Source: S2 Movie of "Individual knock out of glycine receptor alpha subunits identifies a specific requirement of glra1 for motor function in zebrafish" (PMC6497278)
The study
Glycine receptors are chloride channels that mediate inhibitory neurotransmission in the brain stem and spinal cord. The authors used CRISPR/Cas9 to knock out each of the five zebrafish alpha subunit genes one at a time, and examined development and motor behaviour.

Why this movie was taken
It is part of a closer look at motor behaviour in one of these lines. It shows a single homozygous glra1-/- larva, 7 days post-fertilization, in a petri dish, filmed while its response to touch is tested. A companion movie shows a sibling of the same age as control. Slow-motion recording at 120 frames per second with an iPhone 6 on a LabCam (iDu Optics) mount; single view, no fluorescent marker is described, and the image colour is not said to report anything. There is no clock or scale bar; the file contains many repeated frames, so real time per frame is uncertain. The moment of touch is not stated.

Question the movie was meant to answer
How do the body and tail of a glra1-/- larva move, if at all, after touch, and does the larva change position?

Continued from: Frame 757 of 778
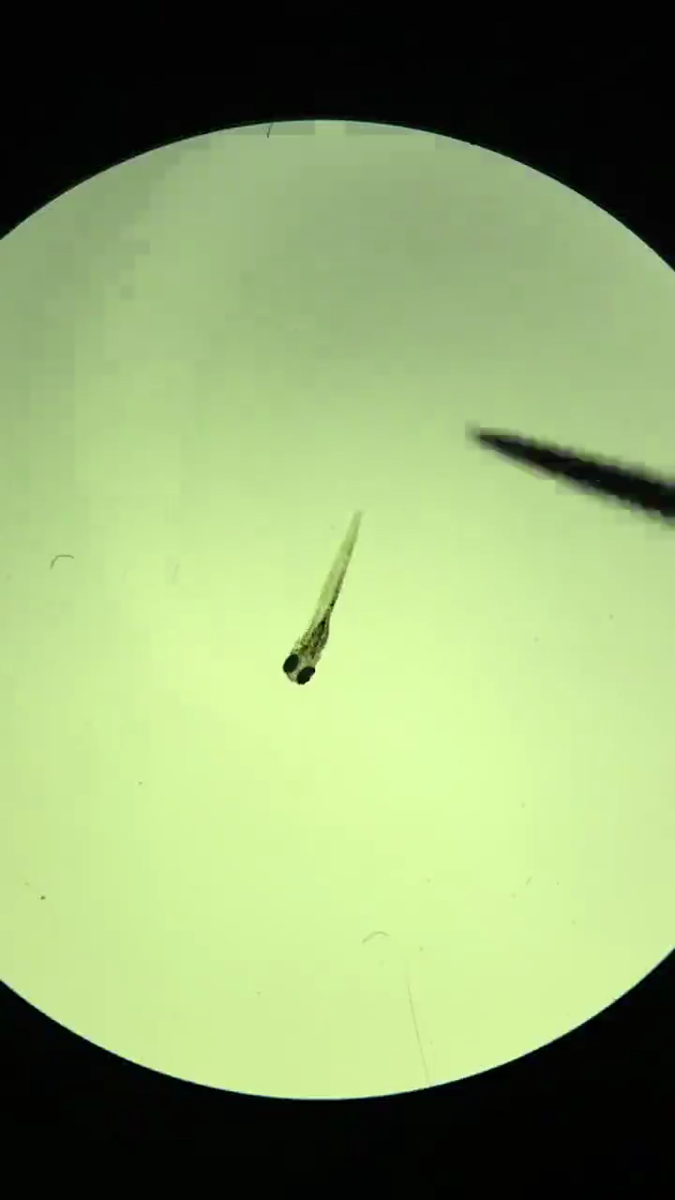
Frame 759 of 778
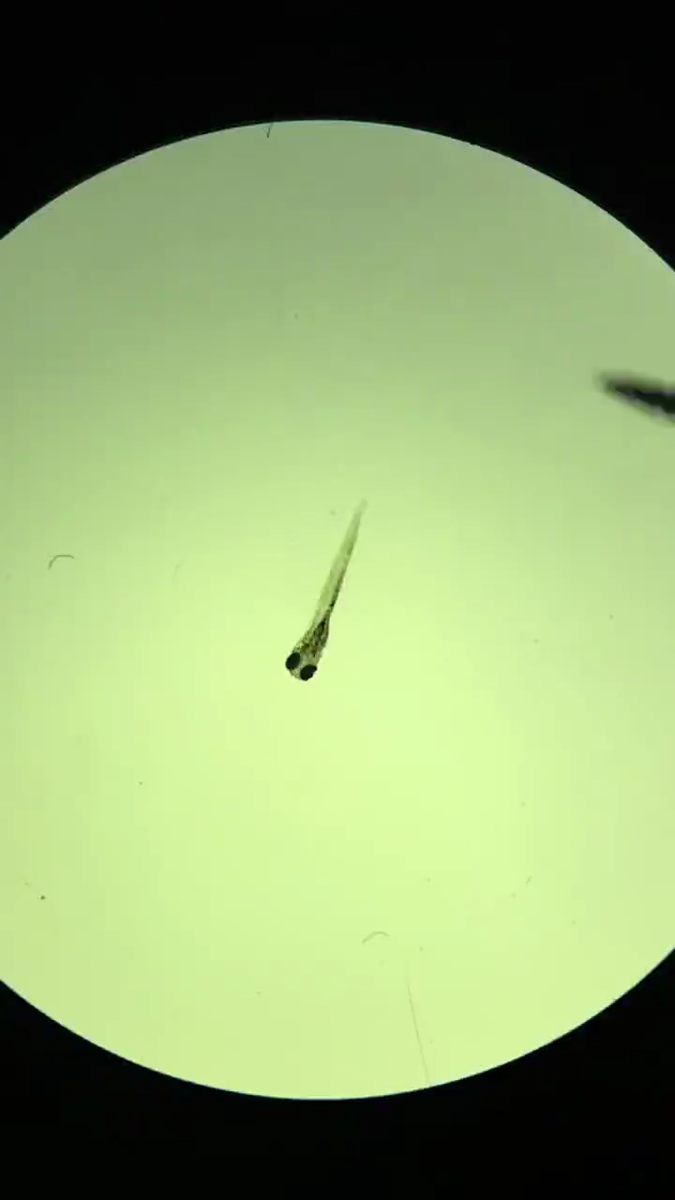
The larva's motor circuit stays silent as the probe, already clear of the water, pulls further away. The trunk and tail remain straight, with no beat or bend. The whole fish shifts slightly tail-first, and its tail tip moves a little more than its head, so it looks a few percent longer. A faint speck beside the tail appears to shift in nearly the same direction, which argues that rebounding water or refraction through the settling surface moves both. Swimming would carry the larva head-first, and muscle would not move the speck.

The apparent lengthening is therefore not good evidence that residual muscle tension is being released, although slight relaxation or a change in pitch cannot be excluded. The eyes remain as far apart as at rest and the trunk looks only slightly broader, so the larva is nearly back in its resting posture; nothing shows whether it righted itself or settled. The absence of delayed swimming fits the earlier reading: without glra1, the touch evoked a brief, poorly propulsive burst, then quiet.

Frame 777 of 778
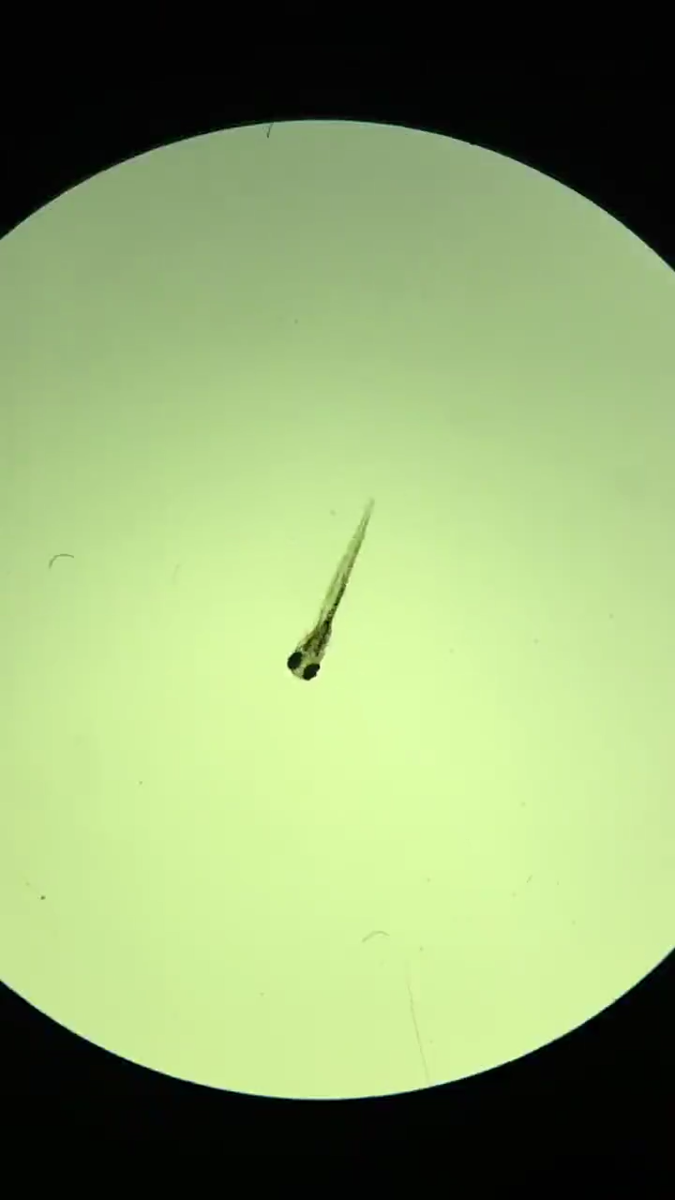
The larva's motor circuit produces no sustained swimming as the recording ends, with the probe gone. Once, the trunk and tail look bowed for an instant, then straight again. The outline breaks into steps just then while the speck beside the tail stays still, so a recording artefact is likelier than a twitch or a ripple.

The larva meanwhile completes its return to the resting posture: its trunk looks about as narrow as before the touch, its eyes are at least as far apart, and its head-to-tail length is back within 1% of rest. No body flexure drives this, so passive settling is as likely as vestibular righting. The brief loss of upright posture was therefore tied to the touch response rather than lasting.

Across the movie, touch evoked rolling, bowing, kinking and apparent shortening, but almost no displacement; the sibling in the companion movie, touched on the tail, makes a C-bend and swims away with alternating tail beats. This contrast fits loss of glra1 disrupting left-right alternation, perhaps by letting both flanks contract together, with the remaining inhibition probably enough for rest. Without muscle or neuron recordings, and with the strongest shortening seen while the fish bent out of view, co-contraction remains an inference.

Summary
Touch neurons in a zebrafish larva's skin excite hindbrain and spinal circuits on both sides. Normally, glycine released across the midline silences one side while the other contracts, giving a C-bend and then alternating tail beats.

This glra1-/- larva stayed straight and still past frame 577, while the probe approached, entered the water (about 275-309) and overlapped the tail tip. A faint bow at entry was probably refraction or water movement, because debris beside the fish shifted with it. From about 587, probably after tail contact, the larva rolled onto its side and bowed strongly toward its belly (peak near 631). It kinked sideways into an S (649-651), then shortened twice, to just over half of its resting span at 663, and re-extended by about 677. It then fell quiet. By the end it had rolled back to its resting posture and length without visible swimming.

This fits weak glycinergic inhibition across the midline, with enough inhibition left for rest. Both flanks may contract together, as after glycine receptor block with strychnine (PMC7438329), but the tightest shortening occurred while head and tail were bent out of view, so it does not prove this. Real times are uncertain because frames repeat.

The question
The larva moves after touch but does not swim away. It rolls, its trunk bows and kinks, its head swings, its tail tip hooks and its body appears to shorten; no sustained alternating tail beats follow. The response spans roughly frames 587-677, and the quiet period runs to the end. Position changes little: comparing frames 1 and 777, the head has moved about 1.2 head-widths, a fifth of a body length, and the body axis has turned by about 26 degrees, while mid-body lies almost where it began. Some late movement was probably passive.

The sibling movie shows the normal pattern. The sibling also tolerates the probe lying across its tail at first, then turns its head about 90 degrees in a C-bend, beats its tail from side to side and travels a little over two body lengths within about 35 file frames. The mutant's failure to escape is therefore abnormal in this pair. The movie answers the movement question clearly for one larva and one trial. It answers only partly why, since roll and out-of-view bending mimic shortening and exact contact is unseen.

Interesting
1. The network is quiet at rest and during weak cues, yet uncoordinated when touched. Losing glra1 may matter mainly under strong drive, with other glycine receptor subunits or GABA sufficing otherwise; glra3 is also expressed in the larval spinal cord (PMC6130310). Confidence is low to moderate. Graded touch and sound, with strychnine or GABA-A blockers and motor nerve recordings, would test this.

2. The larva rolls at response onset, is briefly upright during the S, rolls again, and regains its resting posture only as the probe leaves. Uneven trunk contraction or weak vestibular righting could cause this, but so could the probe's push and passive settling. Confidence is low. Filming mutants and siblings from the side during controlled tilts, and after touch-free stimuli, would separate these.

3. The body bows one way, then kinks into an S, before it shortens, and it relaxes quickly. Successive opposite bends suggest that some left-right or head-tail timing survives, and burst ending may not need glra1. The apparent shortening could be true co-contraction or a side bend seen edge-on. Confidence is moderate for the shapes and low for the cause. Paired left-right motor nerve recordings, or faster two-view filming with muscle calcium imaging, would show which segments contract together.

